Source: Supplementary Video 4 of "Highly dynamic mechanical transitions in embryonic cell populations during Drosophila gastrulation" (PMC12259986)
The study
The authors use line-scan Brillouin microscopy, coupled to a light-sheet fluorescence microscope, to map material properties of cells in living Drosophila embryos during gastrulation. The Brillouin shift (GHz) is used as a proxy for the longitudinal modulus (resistance to compression along one axis).

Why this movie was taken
It is a control. Lipid-rich compartments can alter the Brillouin shift through their refractive index and density, so lipid droplets were imaged in the same embryo. The embryo carries a YFP protein trap in Lsd-2, which binds lipid droplets; no other treatment is stated. Top panel: Lsd2-YFP, apparently inverted grayscale (darker = more signal). Bottom panel: Brillouin shift map, colour bar 4.98 (black/purple) to 5.24 GHz (pale yellow). Both are cross-sectional (YZ resliced) views, averaging two consecutive slices, with the ventral side, where the presumptive mesoderm lies, at the top. The printed clock runs from -6 to 32 min over 20 frames, about 2 min apart; what time zero marks is not stated for this movie. Scale bar 50 µm.

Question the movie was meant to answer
How are lipid droplets distributed over time during ventral furrow formation, and how does that compare with the Brillouin shift map?

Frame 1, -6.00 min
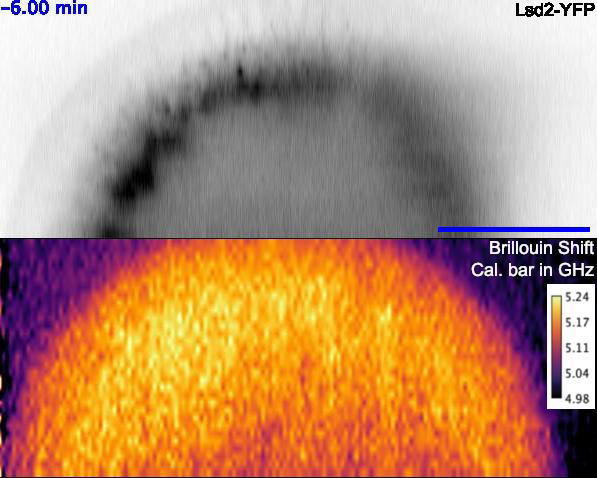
This is a Drosophila embryo around the end of cellularization, seen in cross-section: a single layer of tall epithelial cells surrounds the yolk, with apical surfaces facing outward. Ventral cells, the presumptive mesoderm, normally constrict apically through actomyosin, lengthen, then shorten as they fold inward to form the ventral furrow. Lsd-2, a perilipin, coats lipid droplets and helps regulate their microtubule-based transport. In earlier work, droplets shift basally during cellularization and spread apically again around gastrulation. Because lipid can change refractive index and density, a droplet-rich region could alter the Brillouin shift without the same change in longitudinal modulus. The test is whether the two distributions move together.

At this point the ventral epithelium has not folded: the embryo's outline is still a smooth dome. Lsd2-YFP concentrates in a clumpy arc well beneath the surface, probably the basal cytoplasm next to the yolk, with a few short projections reaching apically and little signal in the outer cell layer. One flank looks diffuse, probably from optical blur, so its weaker signal need not mean fewer droplets. The Brillouin shift is highest in a broad, noisy subsurface zone that partly overlaps this arc but also extends beyond it, so a lipid contribution cannot yet be excluded.

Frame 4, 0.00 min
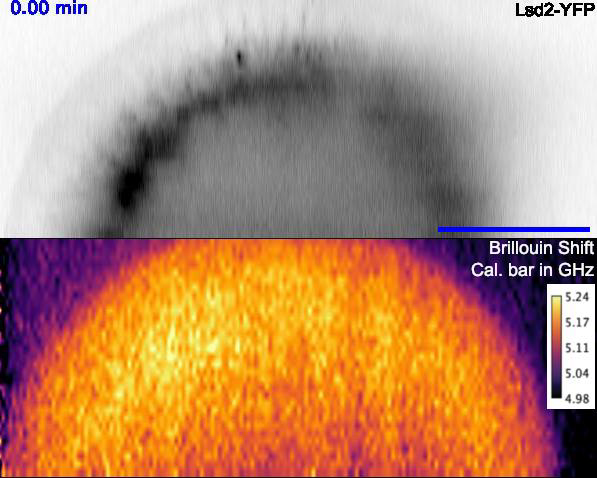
The ventral epithelium is still unfolded, with no visible apical dent, so apical constriction, if it has begun, has not yet bent the tissue. The lipid droplets are rearranging slightly: beneath the ventral midline the dense basal clump has thinned, and a few Lsd-2 puncta now lie several micrometres closer to the apical surface, one of them clearly separate from the arc. This could be the start of microtubule-based apical transport, but cytoplasm moving within lengthening cells could also carry droplets outward, and a different droplet entering the section would look similar. Most droplets remain basal, and those on the sharper flank form a more compact cluster.

The Brillouin shift keeps the same broad high zone, without a clear matching rearrangement. If the panels are aligned, its peak lies nearer the midline than the densest droplet cluster, where the shift is only moderate. Droplet abundance alone therefore probably does not set the shift, although the overlap still allows a partial lipid contribution.

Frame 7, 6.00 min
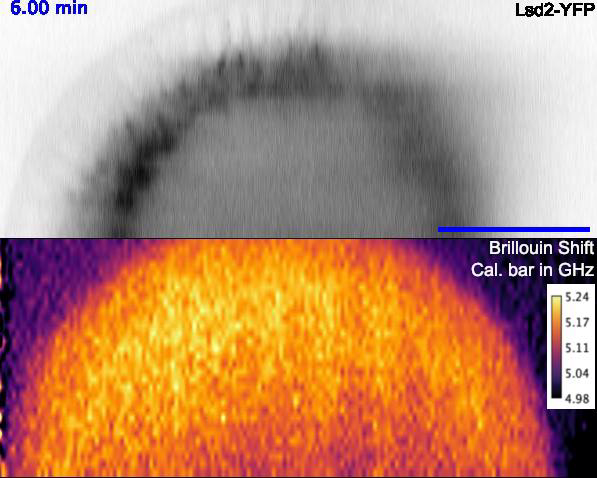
Lipid droplets are now leaving their dense basal store, but not in the same way everywhere. On the sharper flank the outer edge of the Lsd-2 layer moves about 2 µm apically, with finger-like projections, while the compact cluster thins and begins to split. Near the ventral midline the dense core loosens into a broader plateau and its yolk-side edge draws about 4-6 µm toward the cells, but the outer limit hardly changes. A net apical shift of a few micrometres in six minutes suits bidirectional motor runs biased toward apical microtubule minus ends, as reported for this stage (PMC2582182), although single runs are not resolved. Because the flank shares the change, mesoderm lengthening alone is unlikely to explain it. The isolated punctum has stayed at the same depth since 0 min while dimming, so it is weak evidence for continued transport.

The ventral surface shows no furrow within view, though its very apex is cut off by the edge of the section. The high-shift zone does not change measurably, at the midline or on the flank. It shows no clear counterpart to the flank cluster's dispersal, weakening the case for lipid as its main source, though partial overlap remains.

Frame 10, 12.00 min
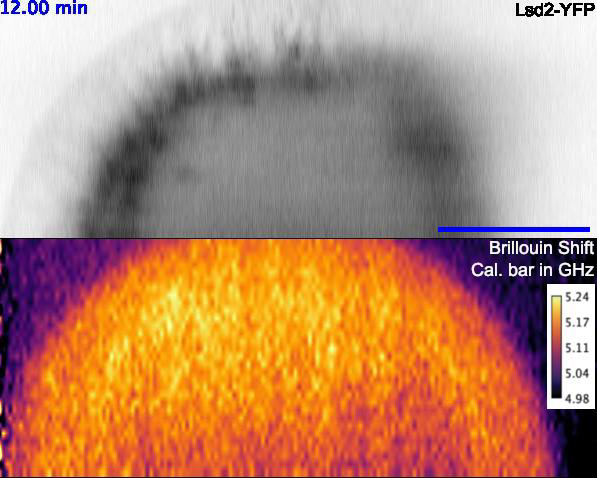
The lipid droplets now behave differently along the epithelium. On the sharper flank they keep spreading outward by another 2-3 µm, and their dense core gives way to a wider, more even band. Nearer the ventral midline, the outer edge of the main droplet layer retreats about 3 µm toward the yolk, leaving a thinner, patchy basal band with narrow Lsd-2 streaks reaching apically. Its yolk-side edge moves slightly the other way, so the layer is squeezed from both sides and is not sinking as a whole. Apical cytoplasm or nuclei moving basally as ventral cells lengthen could exclude droplets from the outer side; no nuclear or membrane marker tests this here, but ventral nuclei do move basally before the furrow in a nucleus-labelled embryo from the same study. Droplets leaving the section could look similar.

No furrow is visible, though the ventral apex lies at the edge of view. The Brillouin shift stays high across a broad subsurface zone and does not narrow with the ventral droplet band. If the panels align, its brightest patch lies slightly apical to the droplets, further separating the shift from lipid abundance without excluding a small contribution.

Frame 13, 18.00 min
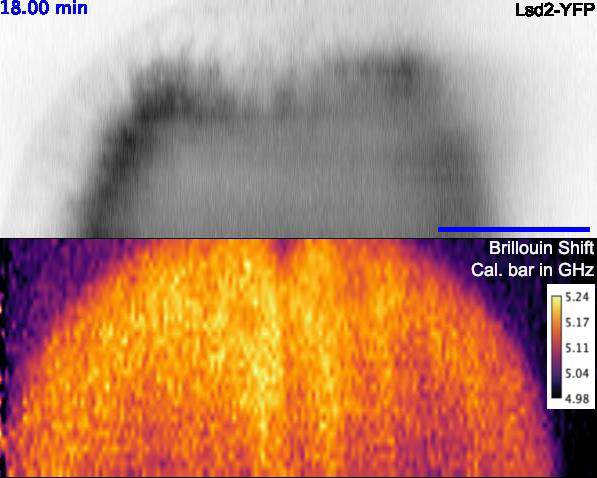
The mesoderm is now folding inward, and its basal side moves before the surface visibly indents. The midline droplet layer has already sunk about 3-4 µm by 14 min, before a faint low-shift dip at 16 min and a clear narrow notch at 18 min, probably outside fluid entering the furrow. By 18 min the layer lies about 11 µm deeper than at 12 min and is sparse, and its yolk-side edge has sunk too, while Lsd-2 stays dense in a shoulder on each side. Lengthening ventral cells probably push their basal cytoplasm and droplets yolkward; ventral cells are known to lengthen as their apices constrict (PMC11586522). Neighbouring cells drawn toward the midline may add to the shoulders. Apical actomyosin presumably drives the folding, though no marker shows it.

The high Brillouin shift starts to do the opposite: two bands emerge flanking the furrow, where droplets are scarce, and the stronger rises by roughly 14 MHz while the high zone on the sharper flank weakens slightly. That zone is still about as high as the weaker band, so the gathering is only beginning. The droplet-rich shoulders gain no matching peak, which is the strongest evidence yet that properties other than lipid content raise the mesodermal shift; a transient 10-20 MHz mesodermal rise was reported before (PMC10172129). The bands run about 25 µm or more past the basal droplet layer, deeper than these cells probably reach, so their lower ends may be optical distortion.

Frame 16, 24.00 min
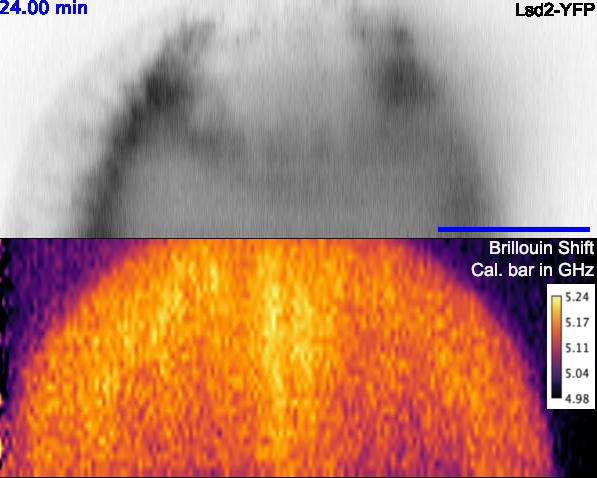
The mesoderm is now largely internalised and the furrow closes behind it. The low-shift notch is gone by 20 min, leaving a thin seam. The two high-shift bands are brightest at 20-22 min, then draw together into a nearly single midline column by 24 min, probably the opposed walls of the invagination. In nucleus-labelled embryos from the same study the highest shift at this stage sits mainly apical to the basally displaced nuclei, which suits sub-apical cytoplasm lining the furrow. A pale, droplet-poor bulge pushes yolkward, and the faint Lsd-2 layer beneath it bows roughly 20 µm deeper, so the ingressing cells probably carry or push their basal droplets ahead.

The dense shoulders stay about 80 µm apart but become steep flanks reaching toward the ventral surface beside the closing furrow. Ectoderm shortening and tilting could bring its basal droplets outward, though apical transport may add to this.

The midline column stays brightest where droplets are sparse, and dims slightly by 24 min, near noise. A weaker high-shift streak now runs along or just apical to the sharper flank's droplets, raising the shift at that shoulder by about 15 MHz since 20 min, while the opposite droplet-rich shoulder still lacks one. A modest local lipid contribution remains possible.

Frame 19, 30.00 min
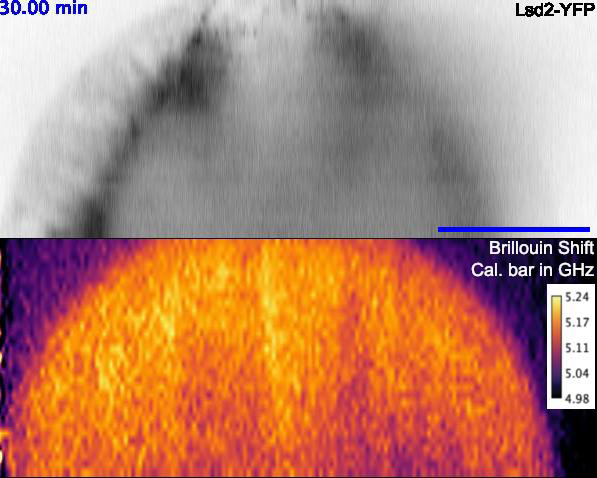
The lateral ectoderm is closing over the internalised mesoderm. The two Lsd-2-rich shoulders converge from roughly 80 to 55 µm apart, probably because ectodermal cells are drawn toward the midline and carry their droplets with them. On the sharper flank, the even droplet band separates into a dense ventral clump and a lateral cluster joined by a thinner stretch; uneven cell movement or droplet transport could explain this. The droplet-poor gap between the shoulders narrows from about 54 to 30 µm near the surface. This shows the neck above the mesoderm closing, while the width of the deeper mesoderm is not marked. The faint Lsd-2 layer beneath it sinks only a few more micrometres by 28 min before becoming hard to trace, perhaps through dispersal or signal loss at depth.

The high-shift midline column thins and dims by roughly 10 MHz, only a little of which is shared by the section as a whole. This is consistent with the mesodermal increase being transient, although cell rearrangement or light scattering could contribute. The droplets do not track this: the densest clump has only a moderate shift, the lateral high-shift streak lies mainly apical to its droplets, and the opposite shoulder borders a low-shift strip, probably yolk wedged between mesoderm and ectoderm, where membrane-labelled embryos from the study show similar low-shift pockets. Lipid abundance therefore still fails to predict the map, though a small local contribution remains possible.

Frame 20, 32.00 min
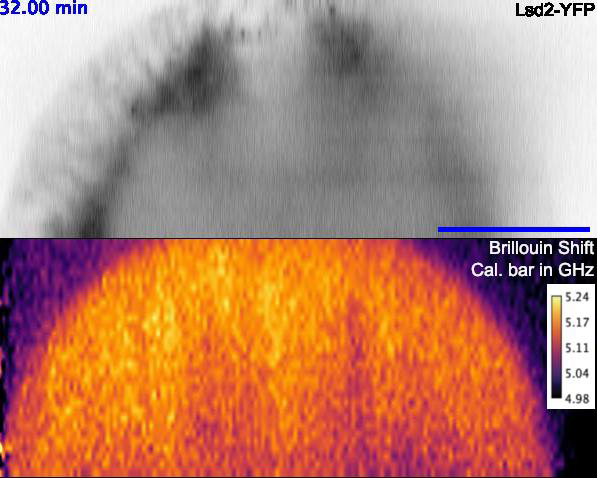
The ectoderm keeps converging over the internalised mesoderm, but slowly: the two droplet-rich shoulders close only a few more micrometres, to about 50 µm apart. On the sharper flank, the ventral droplet clump edges toward the midline and now ends in a blunt lateral step, while the Lsd-2 band beyond it fades. Cells near the midline may be shifting faster than their lateral neighbours, or droplets may be redistributing within them; without membranes these cannot be separated.

The midline high-shift column shortens to a patch below the surface with a faint tail toward the yolk. Its narrow core loses several MHz, but the midline as a whole barely changes since 30 min: relative to the rest of the section it is already back near its level before furrowing, so the transient mesodermal rise is essentially over. The droplets show no parallel change. The densest clump still has only a moderate shift, with brighter patches near its edges, and a low-shift strip persists beneath the opposite shoulder. Across the movie, then, droplet distribution does not explain the rise and fall of the mesodermal shift. Local lipid effects remain possible, and Lsd-2 says nothing about other contributors to refractive index or density.

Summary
In this Drosophila embryo, epithelial cells keep most Lsd-2-coated lipid droplets in basal cytoplasm beside the yolk. At -6 min the droplets form a clumpy arc under an unfolded ventral epithelium. By 6 min they loosen and shift apically by a few micrometres, consistent with the minus-end-biased transport known at this stage (PMC2582182). By 12 min spreading continues on the sharper flank, while the midline layer thins.

The mesoderm then invaginates, presumably driven by apical actomyosin. The midline droplet layer begins to sink by 14 min, before a faint surface dip at 16 min and a notch at 18 min that closes by 20 min. It becomes sparse and reaches about 30 µm deeper by 24 min than at 12 min, probably pushed or carried by ingressing cells, while droplet-rich shoulders remain on each side. The shoulders stay about 80 µm apart until 24 min, then converge to about 50 µm by 32 min as ectoderm apparently moves over the mesoderm.

The Brillouin shift begins high across a broad subsurface zone. Two mesodermal bands emerge at 18 min, peak at 20-22 min while the flank zone falls, form a near-single midline column by 24 min, then fade: by 30-32 min the midline's excess over the rest of the section is back near its starting value.

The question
Lipid droplets start basally, spread apically, then become sparse in the folding mesoderm and dense in the flanking shoulders. The Brillouin map does not follow this sequence. The 20-24 min frames show it best: the shift peaks in droplet-poor mesoderm, with almost no overlap between the densest droplets and the highest shift, while the shoulders are only moderate. The link between the two weakens as the furrow forms, from a moderate correlation at -6 min (about 0.5) to about 0.1 at 20-24 min. Droplet abundance therefore does not explain the transient mesodermal increase.

The movie answers the distribution question fairly clearly, but excludes a lipid contribution only partly. The patterns partly overlap early, a flank streak borders droplets at 24 min, and this is one noisy embryo, half blurred. The embryo outlines in the two panels agree within about 4 µm on the sharper flank, so gross misalignment is unlikely. The bands' deep ends pass the basal droplet layer and may be optical.

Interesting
First, the ingressing mesoderm is droplet-poor, with a faint Lsd-2 layer bowed beneath it at 24 min. Mesoderm may keep its droplets basal, or leave some to neighbours or yolk. The depletion is fairly certain; its cause is not. Membrane and yolk markers with droplet tracking would separate these.

Second, faint radial Lsd-2 streaks in the flank's outer layer grow stronger from about 20 min and are about 8-9 µm apart at 32 min, close to a cell width. Droplets may be threading apically between nuclei and lateral membranes. I am moderately confident in the pattern, but less so in the source, since diffuse Lsd-2 could contribute. Nuclear and membrane labels, a neutral lipid dye and acute microtubule disruption would test this.

Third, a narrow low-shift strip lies beneath the opposite shoulder and deepens from about 20 min, with a weaker counterpart beneath the sharper shoulder. Membrane-labelled embryos from the same study show low-shift pockets where yolk sits between mesoderm and ectoderm, so a yolk wedge is the likeliest reading, though scattering by overlying tissue could add to it. Confidence is moderate. A yolk marker in the same section, or imaging from another angle, would settle it.

